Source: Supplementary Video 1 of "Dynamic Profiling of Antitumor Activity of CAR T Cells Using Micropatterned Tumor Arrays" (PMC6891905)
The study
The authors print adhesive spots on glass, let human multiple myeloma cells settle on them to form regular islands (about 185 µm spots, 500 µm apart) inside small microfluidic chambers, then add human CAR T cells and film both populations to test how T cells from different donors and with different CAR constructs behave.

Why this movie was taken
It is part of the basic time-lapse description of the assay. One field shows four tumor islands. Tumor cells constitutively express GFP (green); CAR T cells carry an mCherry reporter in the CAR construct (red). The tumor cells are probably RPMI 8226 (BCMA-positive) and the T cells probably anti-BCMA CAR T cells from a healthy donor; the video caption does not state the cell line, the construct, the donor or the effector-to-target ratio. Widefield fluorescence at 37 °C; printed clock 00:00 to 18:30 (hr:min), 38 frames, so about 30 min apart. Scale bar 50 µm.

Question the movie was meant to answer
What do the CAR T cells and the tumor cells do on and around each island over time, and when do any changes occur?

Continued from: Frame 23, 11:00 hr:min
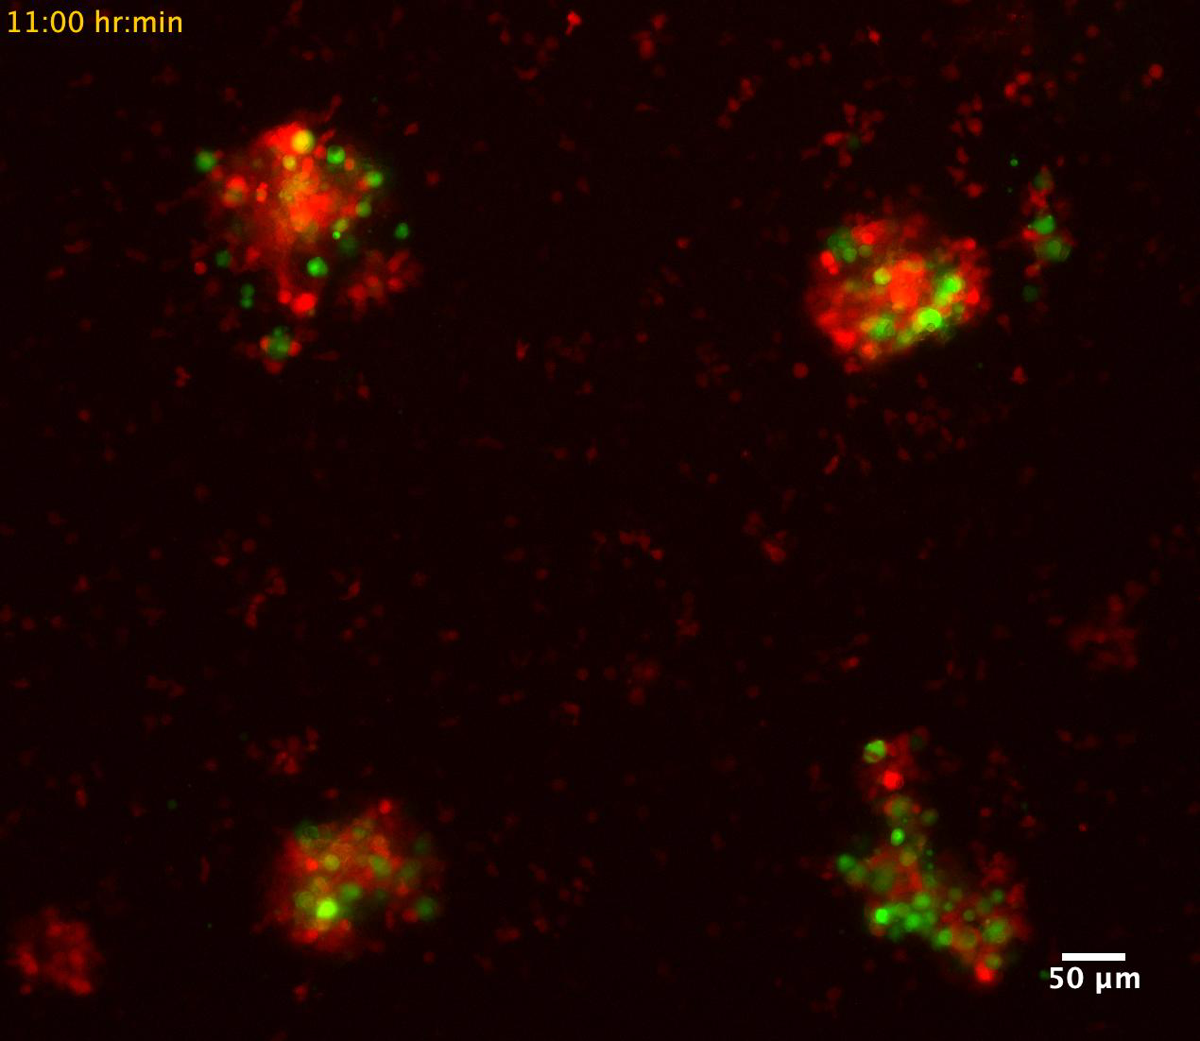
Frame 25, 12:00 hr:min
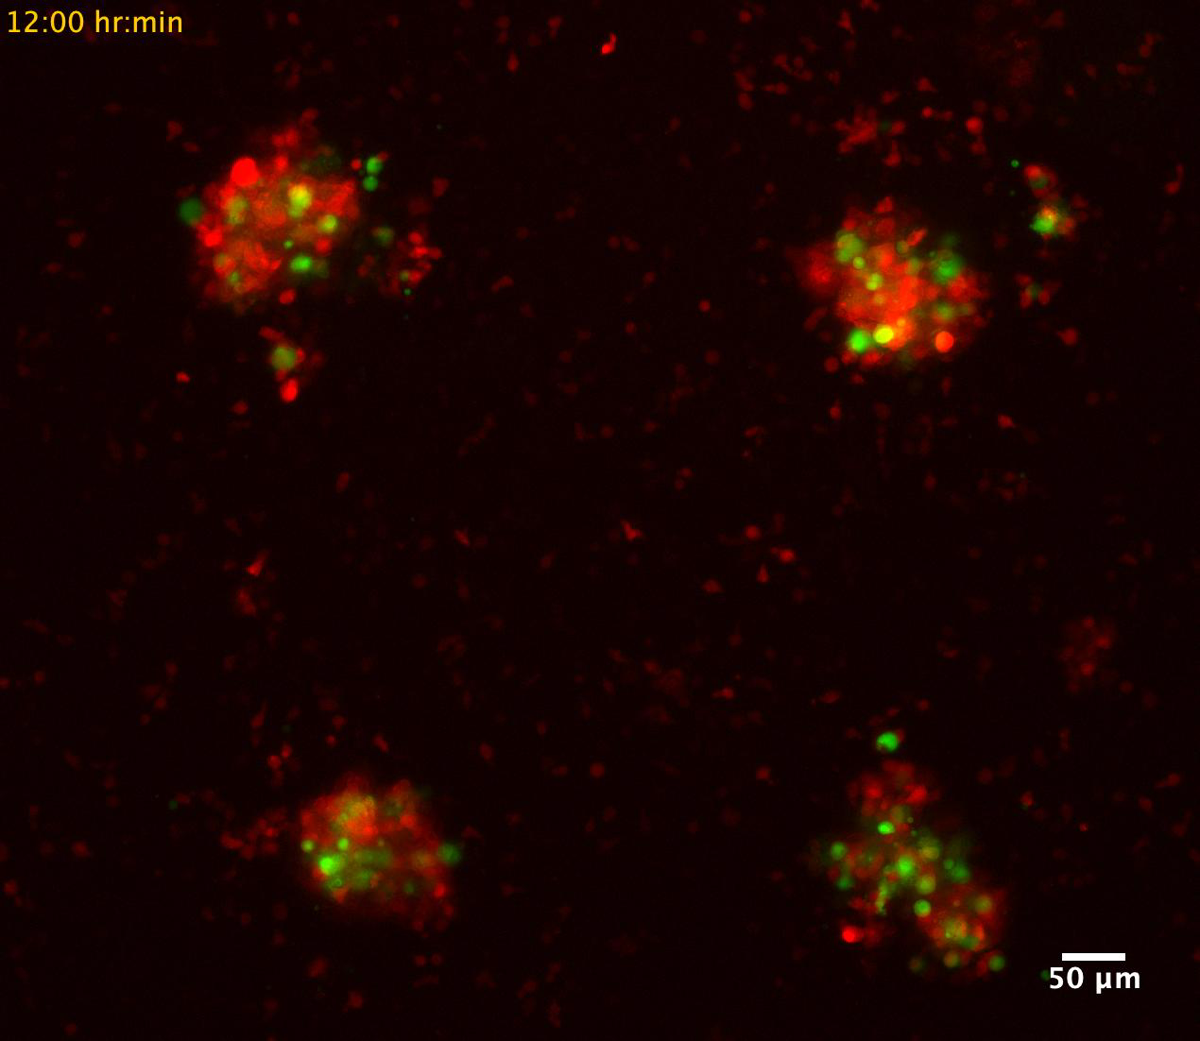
The T cells keep remodelling the aggregates, while tumor loss remains partial: roughly half of each island's starting GFP is left. The upper-left aggregate compacts and shifts away from its right-hand satellite. T cells bridge it to the GFP-positive cell below at 11:30, but the bridge parts by 12:00. If this is the cell seen there since about 08:30, it has kept GFP through more than three hours of T cell contact, suggesting slow or failed killing.

Several distinct GFP cells now lie inside this aggregate, which weakens my idea of preferential interior killing; fewer line its lower margin, through either engulfment or lysis. A large, round, intensely mCherry-positive body appears at its upper margin by 12:00, perhaps an activated blast, a dying swollen cell or fused signal from stacked cells.

The upper-right satellite tightens to fewer visible GFP cells. The lower-right lobes remain distinct, so I overstated their merging, and the GFP-positive cell at the top stands apart from the T cells that had linked it. The bystander T cell cluster drifts to the field edge and disappears, probably leaving rather than joining.

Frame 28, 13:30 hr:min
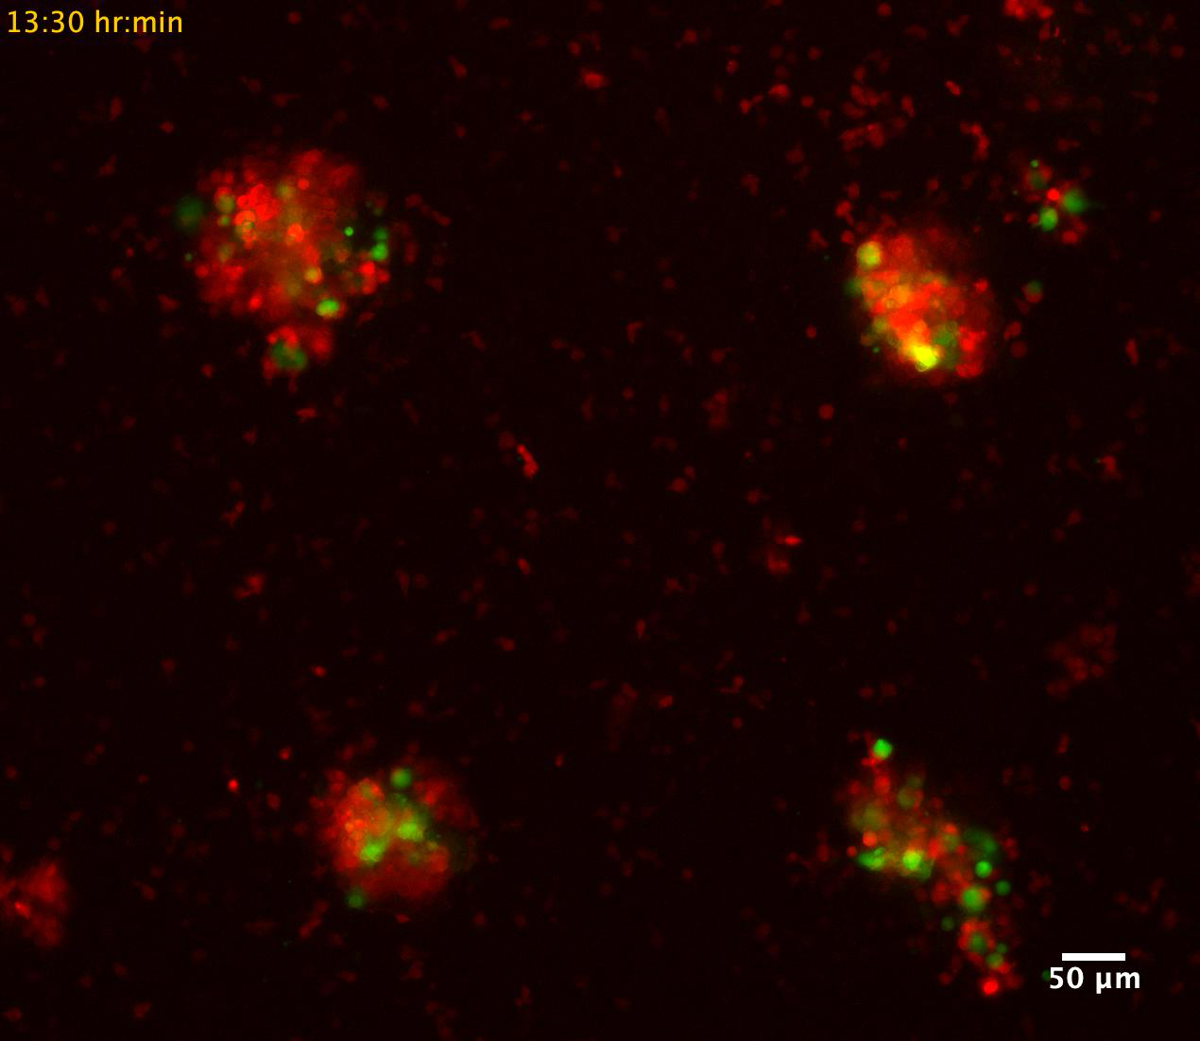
The T cells are still pulling tumor cells in and letting them go, and GFP loss stays gradual and uneven. The upper-left aggregate takes in its right-hand satellite by 12:30 and regains contact with the GFP-positive cell below by 13:30; that long-gripped cell still holds its dye, consistent with slow or failed killing. The intensely mCherry-positive body there enlarges and becomes lobed by 13:00, then gives way to several separate T cells, so I now favor a tight T cell clump over a single blast or dying cell.

The upper-right aggregate narrows from roughly 150 to 115 µm. A large GFP-filled cell beside it at 13:00 is gone by 13:30, through lysis or recapture. The lower-right aggregate stretches into a thin tail of tumor and T cells, with many GFP cells surviving, and T cells now connect its upper outlier.

A T cell cluster appears at the field edge beside the lower-left island, possibly the bystander returning, so its departure was not necessarily final.

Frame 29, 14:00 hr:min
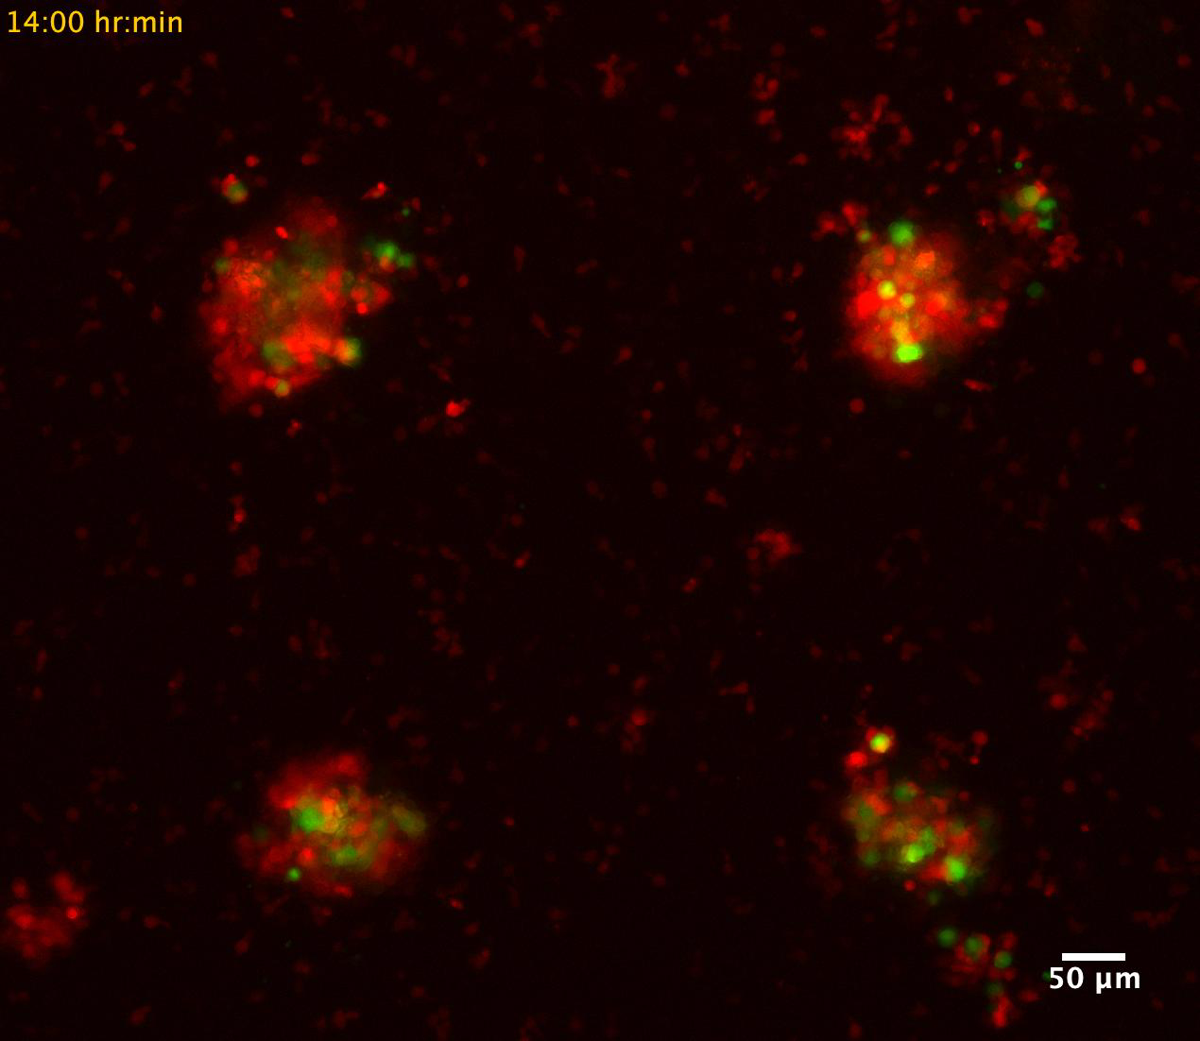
The T cells continue to shift, join and split the aggregates, which now hardly depend on the printed spots. The upper-left aggregate withdraws its upper rim and moves onto the long-gripped GFP-positive cell below, absorbing it with its T cells as the neck between them disappears. If this is the same cell, it still holds GFP after more than five hours of T cell contact, so it has escaped lysis so far. A GFP-positive cell with attached T cells is left outside the opposite rim, probably detached as the mass moved. Interior GFP is more diffuse, but defocus could explain this as well as killing.

The lower-right aggregate rounds up as its tail breaks off into a satellite of several GFP-positive cells and T cells, probably because contraction exceeded adhesion at the thin link. The lower-left aggregate broadens and moves about 45 µm back toward the nearby T cell cluster, which still has not joined. Only a few sharp tumor cells remain visible there and about a dozen in the upper-right aggregate. Total GFP barely changes on any island in this half hour, at about a third to under half of its starting level, so tumor loss has slowed.

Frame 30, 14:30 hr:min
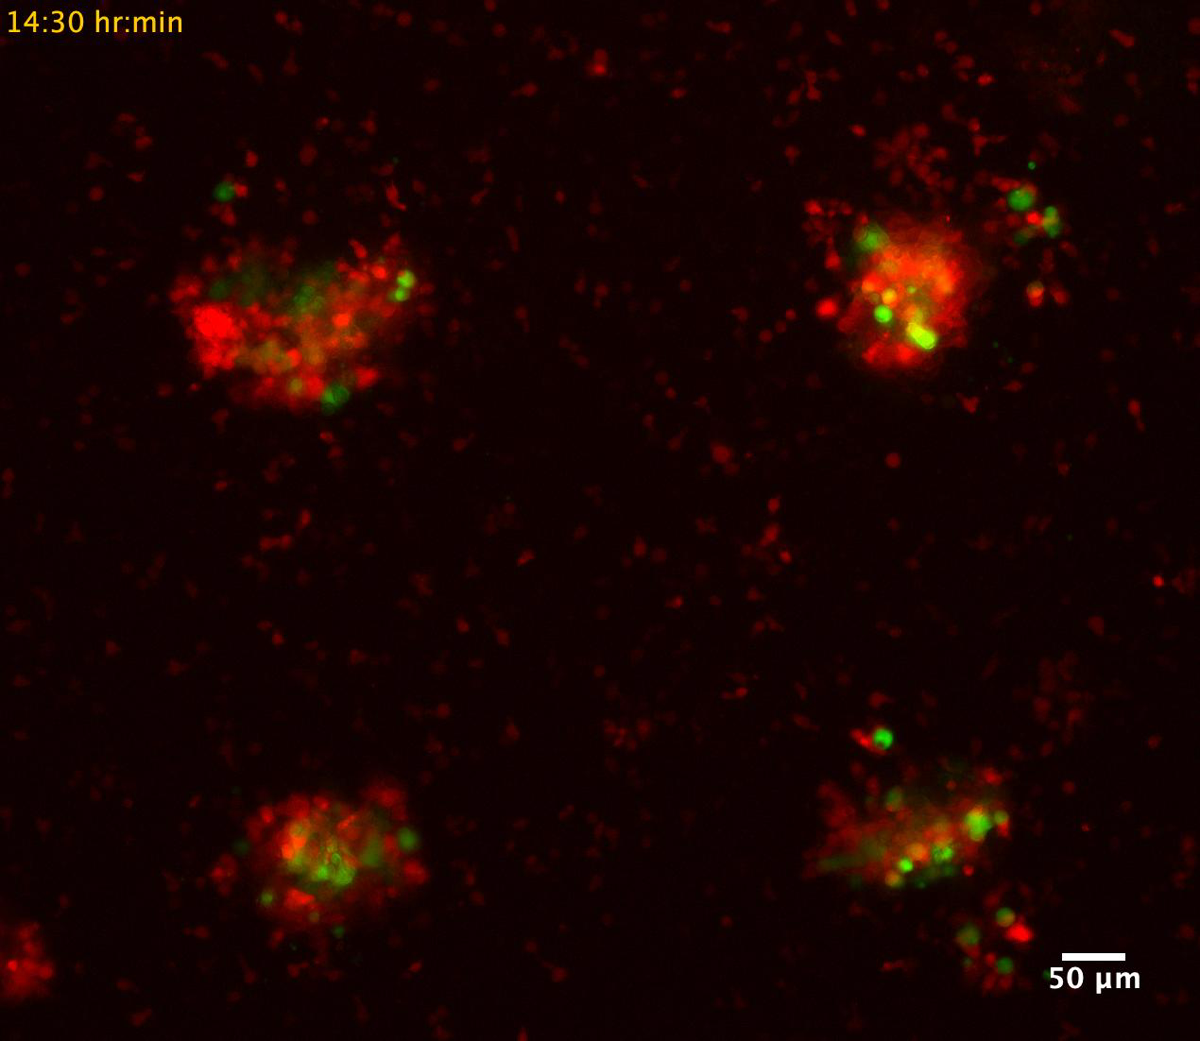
The T cells are still reshaping the aggregates faster than they are visibly eliminating tumor cells. The upper-left aggregate flattens and spreads sideways, from roughly 155 to 200 µm across, while its T cells concentrate into a dense mCherry mass on one flank. T cell adhesion and traction pulling in opposing directions probably drive this, and the GFP-positive pair beside the opposite flank now sits at its rim. Most GFP in this aggregate is dim and diffuse, with few sharply defined cells, consistent with cumulative killing, but defocus and overlying T cells remain alternatives. Its upper outlier keeps GFP with T cells attached.

The lower-right aggregate stretches again, so the rounding I reported was temporary; its satellite remains separate, and several bright GFP-positive cells survive. Above the upper-right aggregate, a loose T cell group moves close to the rim, perhaps as further recruitment. The bystander cluster instead shifts away from the lower-left aggregate toward the field edge, still without joining.

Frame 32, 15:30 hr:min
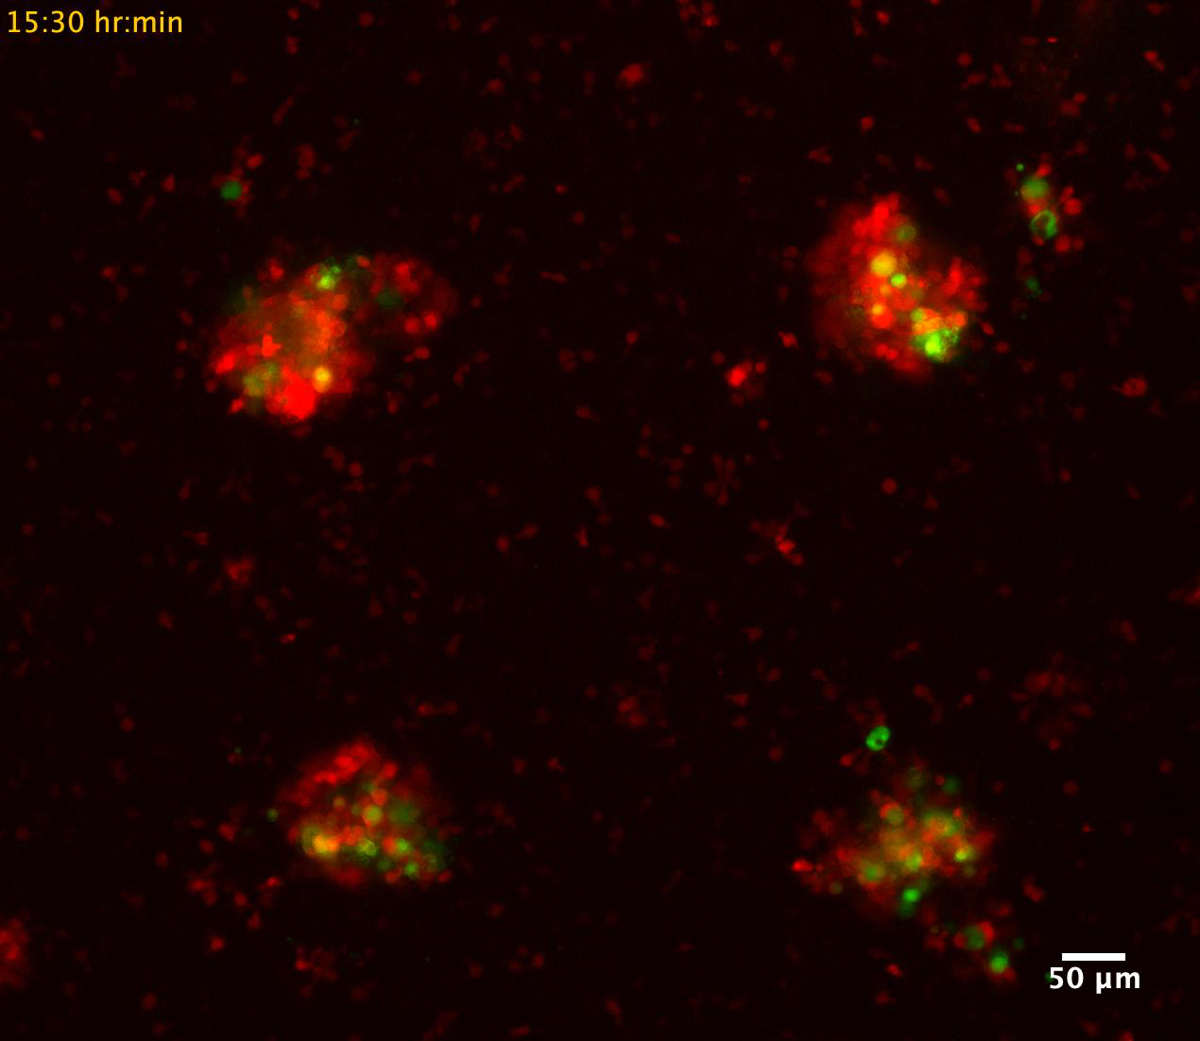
The T cells are still bringing in reinforcements at 15 hours. The loose T cell group above the upper-right aggregate remains outside at 15:00, but by 15:30 it is gone and that aggregate's upper rim is packed with mCherry, so it most likely joined as a packet. Single T cells between the islands are now roughly half again as numerous as at 12:00; division, release from the aggregates or arrival from outside could each supply them.

A tumor cell in the upper-right satellite is ring-shaped from 15:00, its GFP thinned to a shell around a dark interior. A large vacuole displacing cytosol during injury is plausible; an overlying or internalized cell, or defocus, could look similar. Retained GFP argues against complete membrane rupture. The GFP-positive outlier above the lower-right aggregate elongates and shows dark pockets too, but it had such pockets at 10:00–11:00 and filled in again, so they are weak evidence of damage.

The upper-left aggregate pinches at 15:00 into a compact body and a T cell-rich side lobe, so its flattening was temporary. The lower-left aggregate gains a T cell cap as it shifts upward. Several tumor cells there and in the lower-right keep GFP, and total GFP hardly changes on any island.

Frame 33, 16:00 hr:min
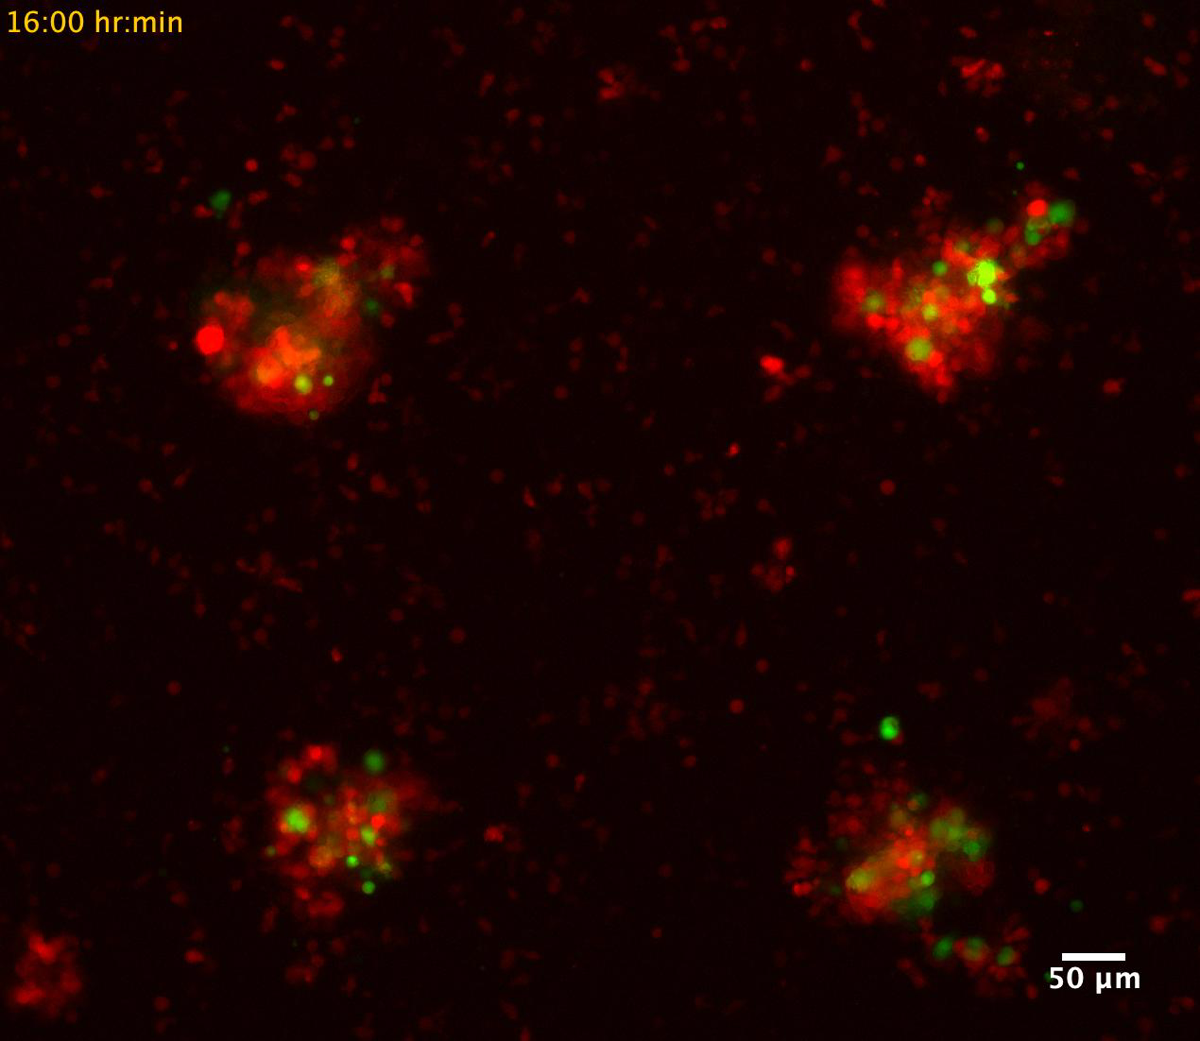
The T cells are reconnecting the upper-right aggregate with its satellite, about five and a half hours after their link broke. The main mass now reaches a mixed neck toward it, while its brightest GFP cells appear at the neck and its T cell-packed upper rim seems to have moved to the opposite flank. T cell traction may have turned the whole aggregate, though internal rearrangement is also possible.

The outlier above the lower-right aggregate is again a compact, mostly filled cell and its total GFP has recovered, so transient vacuolation, overlap or focus explains its dark pockets better than lethal injury. In melanoma models, tumor cells can repair sublethal T cell damage and survive (PMC8410835); whether that happened here is unknown.

The lower-left aggregate loosens, its T cell cap disperses, and small, bright GFP bodies sit near its lower rim. Similar bodies border the upper-left aggregate. Apoptotic fragmentation is plausible, but sharper focus on small cells could look alike. GFP survives on all four islands, while the bystander T cell cluster reappears at the field edge, still separate.

